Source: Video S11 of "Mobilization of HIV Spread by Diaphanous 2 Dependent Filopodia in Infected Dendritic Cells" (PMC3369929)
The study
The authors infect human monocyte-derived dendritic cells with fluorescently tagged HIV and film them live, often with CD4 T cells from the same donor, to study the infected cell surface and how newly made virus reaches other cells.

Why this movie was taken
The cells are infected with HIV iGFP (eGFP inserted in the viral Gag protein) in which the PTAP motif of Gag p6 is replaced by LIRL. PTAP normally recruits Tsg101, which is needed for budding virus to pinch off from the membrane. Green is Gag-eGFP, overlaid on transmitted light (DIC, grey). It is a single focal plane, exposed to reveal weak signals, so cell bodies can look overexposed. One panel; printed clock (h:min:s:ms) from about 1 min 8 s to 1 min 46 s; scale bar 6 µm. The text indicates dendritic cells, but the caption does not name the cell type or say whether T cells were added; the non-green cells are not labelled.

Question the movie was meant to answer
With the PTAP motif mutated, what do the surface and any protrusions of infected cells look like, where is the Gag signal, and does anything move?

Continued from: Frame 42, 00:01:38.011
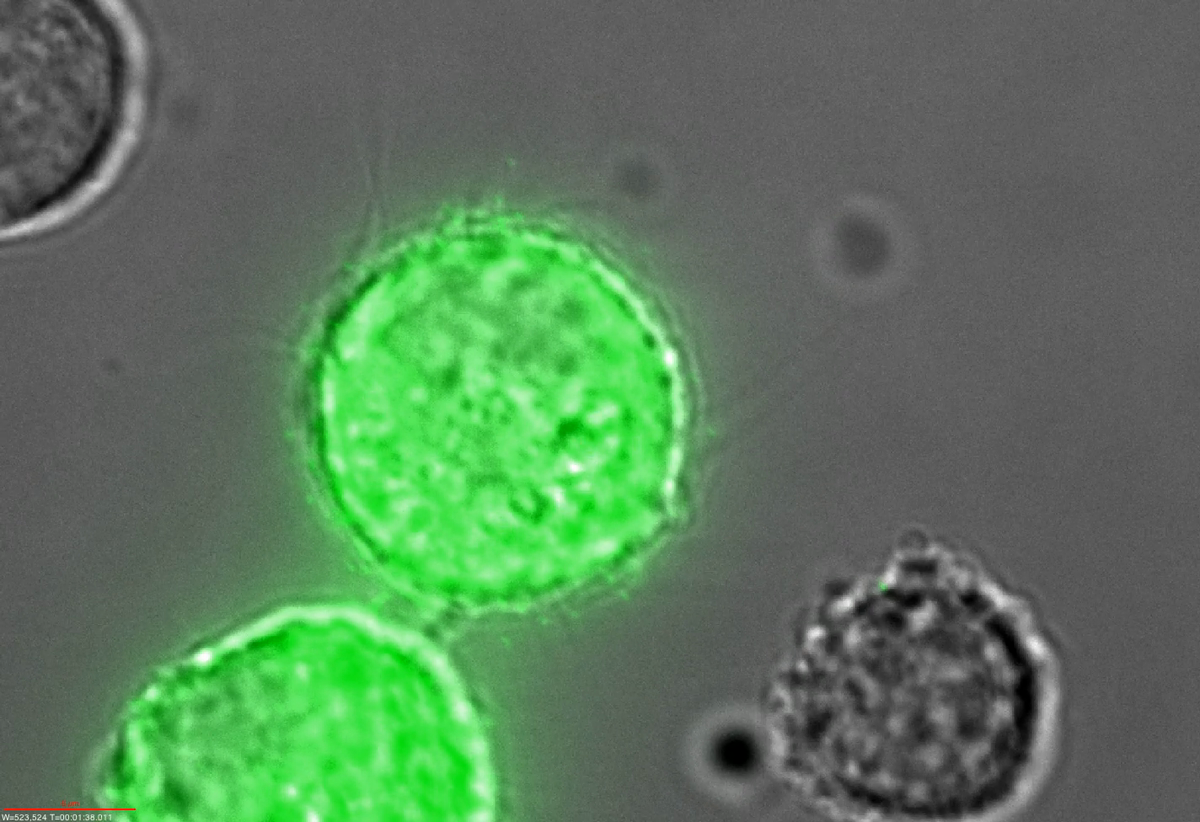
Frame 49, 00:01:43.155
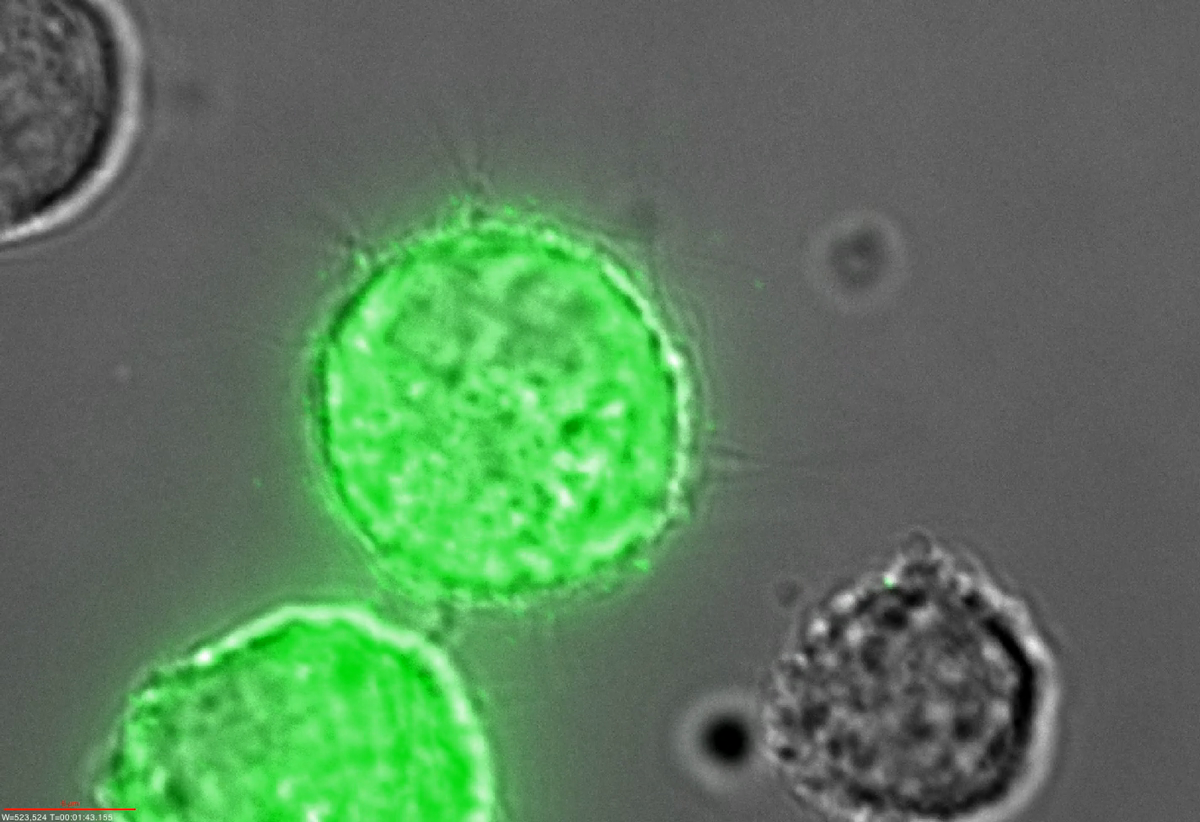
The infected cell's longest process swings like a flexible rod. Facing the granular cell, it pivots about 40° toward that cell over these 5 seconds, ending about 8 µm long and still short of contact. A Gag speck about 8 µm out moves the same way for roughly the first two seconds, nearly in line with the process and just beyond its visible end, then is lost. This again fits Gag carried at or near a filopodial tip, though a passing particle remains possible. The Gag spot 1 µm off the edge barely moves, as expected for a bud tethered near the base.

On the opposite side, the upright group tilts outward by tens of degrees, away from the granular cell, while threads reappear at the top. A Gag speck above the upper edge shifts about 2 µm the same way over some two seconds, over a short projection that leans with it, so it too is probably attached. Lower on that side, one spot creeps about 1.5 µm along the edge and another holds about 3 µm out in the last frames. Gentle flow could splay both groups, but floating bodies drift in differing directions. A brighter Gag speck far above the cell shifts about 1.7 µm over three sightings, then is lost, and may be free.

The granular cell's Gag spot stays in place, with no visible transfer.

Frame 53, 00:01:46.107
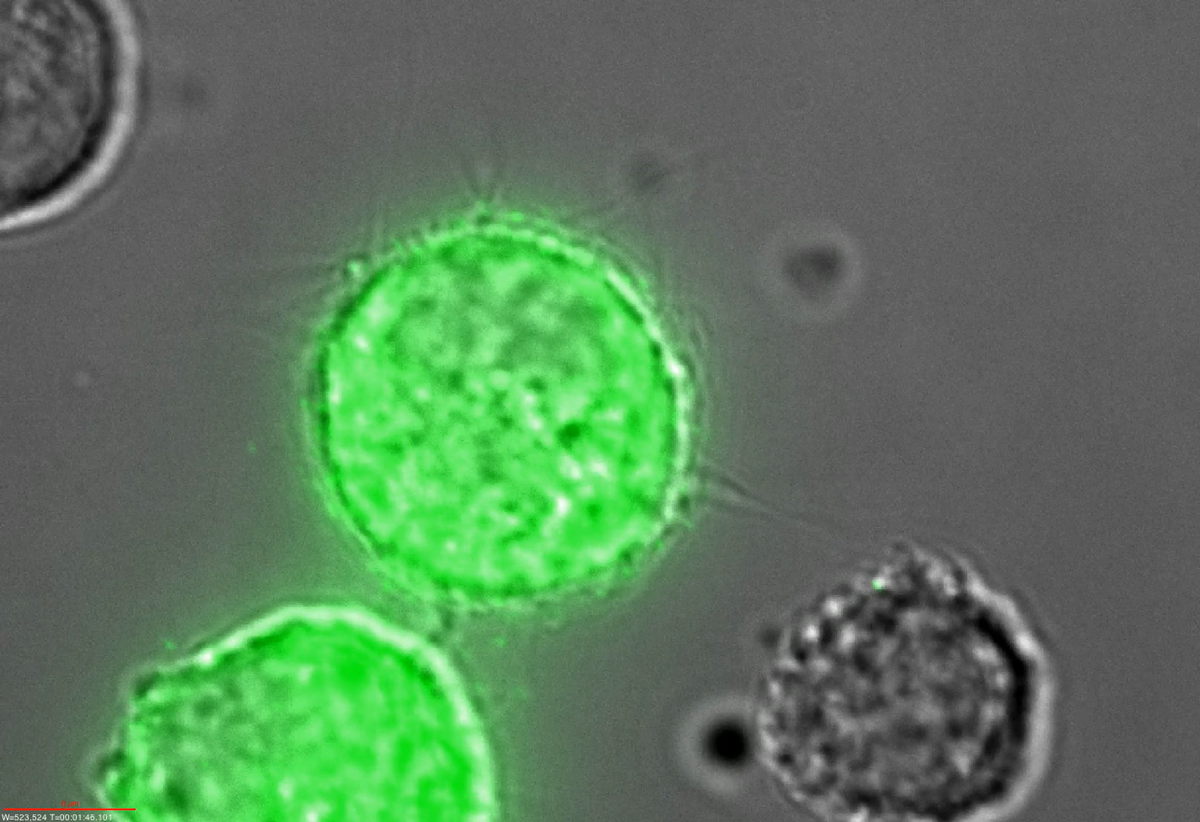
The infected cell swings its longest process about another 20° toward the granular cell, bringing the faint distal end to within about 1 µm of that cell's lobe, about as close as the lower processes came at the start. The process may touch, but the join is unresolved and the granular cell shows no clear pull or Gag transfer. The shaft stays nearly straight, so it is turning mainly at its base; that alone cannot separate passive pivoting from the active, twist-driven sweeping described for filopodia of other cells (PMC8960877). Other threads now point away from the granular cell, and two floating bodies drift that way too, so gentle flow may contribute.

On the upper edge another process swings away from the granular cell, and for the first 1.5 seconds a faint Gag speck several micrometres out turns the same way by about 2 µm, as Gag held near its tip would. On the infected cell's far side, a Gag spot about 3 µm out stays visible throughout, moving roughly 1.5 µm along the cell edge. Its slow, steady course favours a bud on an unseen process over a freely diffusing virion. The spot facing the granular cell fades, probably by leaving focus.

The granular cell shifts about 0.4 µm toward the infected pair, carrying its bound Gag, as its rounded knob becomes less distinct. Overall, mobile processes persist, with little Gag along most shafts but repeated specks at or near their ends; this movie alone cannot show how PTAP loss affects that.

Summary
Infected cells, probably dendritic, make Gag-eGFP in the cytosol and assemble it at the plasma membrane. Normally PTAP recruits Tsg101 so that ESCRT can cut the bud neck; without PTAP, buds should tend to stay attached. Throughout (1:07.8–1:46.1), the central cell stays rounded and Gag-filled, with a short surface fringe and Gag spots at or near its edge. It also bears hair-thin processes, probably actin filopodia, up to about 8 µm long. They bend and pivot within seconds, coming and going mainly by swinging through the focal plane or folding down (1:12–1:17, 1:29–1:38). From 1:38 to 1:46 one swings about 60° toward the granular cell, ending within about 1 µm of it without resolved contact. Gag specks repeatedly sit at or near the ends of processes, most clearly on an upright one at 1:30.7–1:32.1, and move with them. A Gag spot hovers about 1.5 µm off the edge from about 1:14 to 1:32, and another drifts slowly about 3 µm out at 1:42–1:46; both are probably tethered. The granular cell shifts and reshapes a bleb-like lobe while carrying its own Gag spot. No release or transfer is seen.

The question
Largely answered by description. With PTAP mutated, the infected cell still has a fringed surface and long, mobile processes, clearest at 1:07.8, 1:29.2 and 1:46.1. Gag fills the body and forms spots at or near the edge; most of each long shaft carries little visible Gag, but faint specks lie at or near several ends (1:07.8–1:09.3, 1:12–1:15, 1:30.7–1:32.1, 1:38.7–1:41). They swing with the shafts by up to about 2 µm in one to two seconds, so the main motion of Gag is being carried by pivoting processes; some spots also creep along the edge. Directed transport along a shaft is not shown, and attachment is inferred from position and shared motion. Saturation hides Gag inside the body, and one focal plane loses processes and spots. Newly made virions are also reported in long filopodia of dendritic cells productively infected with HIV (PMC4652184), so the mutant does not obviously abolish this pattern, but without a matched PTAP-intact control any change in number, length or Gag load cannot be judged.

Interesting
1. The granular cell keeps a Gag spot at its margin through the whole movie as it moves, faint at first and clear from about 1:13, so binding is very likely. It could be a captured particle from residual release (Alix offers a weaker, PTAP-independent route; PMC2651531) or a shed fragment; whether it is surface-bound or internal is unknown. Test with z-stacks, a surface membrane dye, protease stripping, and Env or receptor blockade.

2. The longest process sweeps as a nearly straight shaft, turning at its base at roughly 7° per second, perhaps helping it present tip Gag to neighbours. Whether flow, thermal motion or active twist of the actin core drives it is open; filopodia of other cells sweep actively (PMC8960877). Test with an actin reporter, fast 3D imaging, controlled flow and actin inhibitors.

3. Some Gag spots linger 1–4 µm off the edge without a visible link. Tethering is likely, its nature a guess: unseen filopodia, chained buds, or tetherin (BST-2), which holds virions on other cells. Test with correlative electron microscopy, tetherin knockdown, and matched PTAP-intact virus.

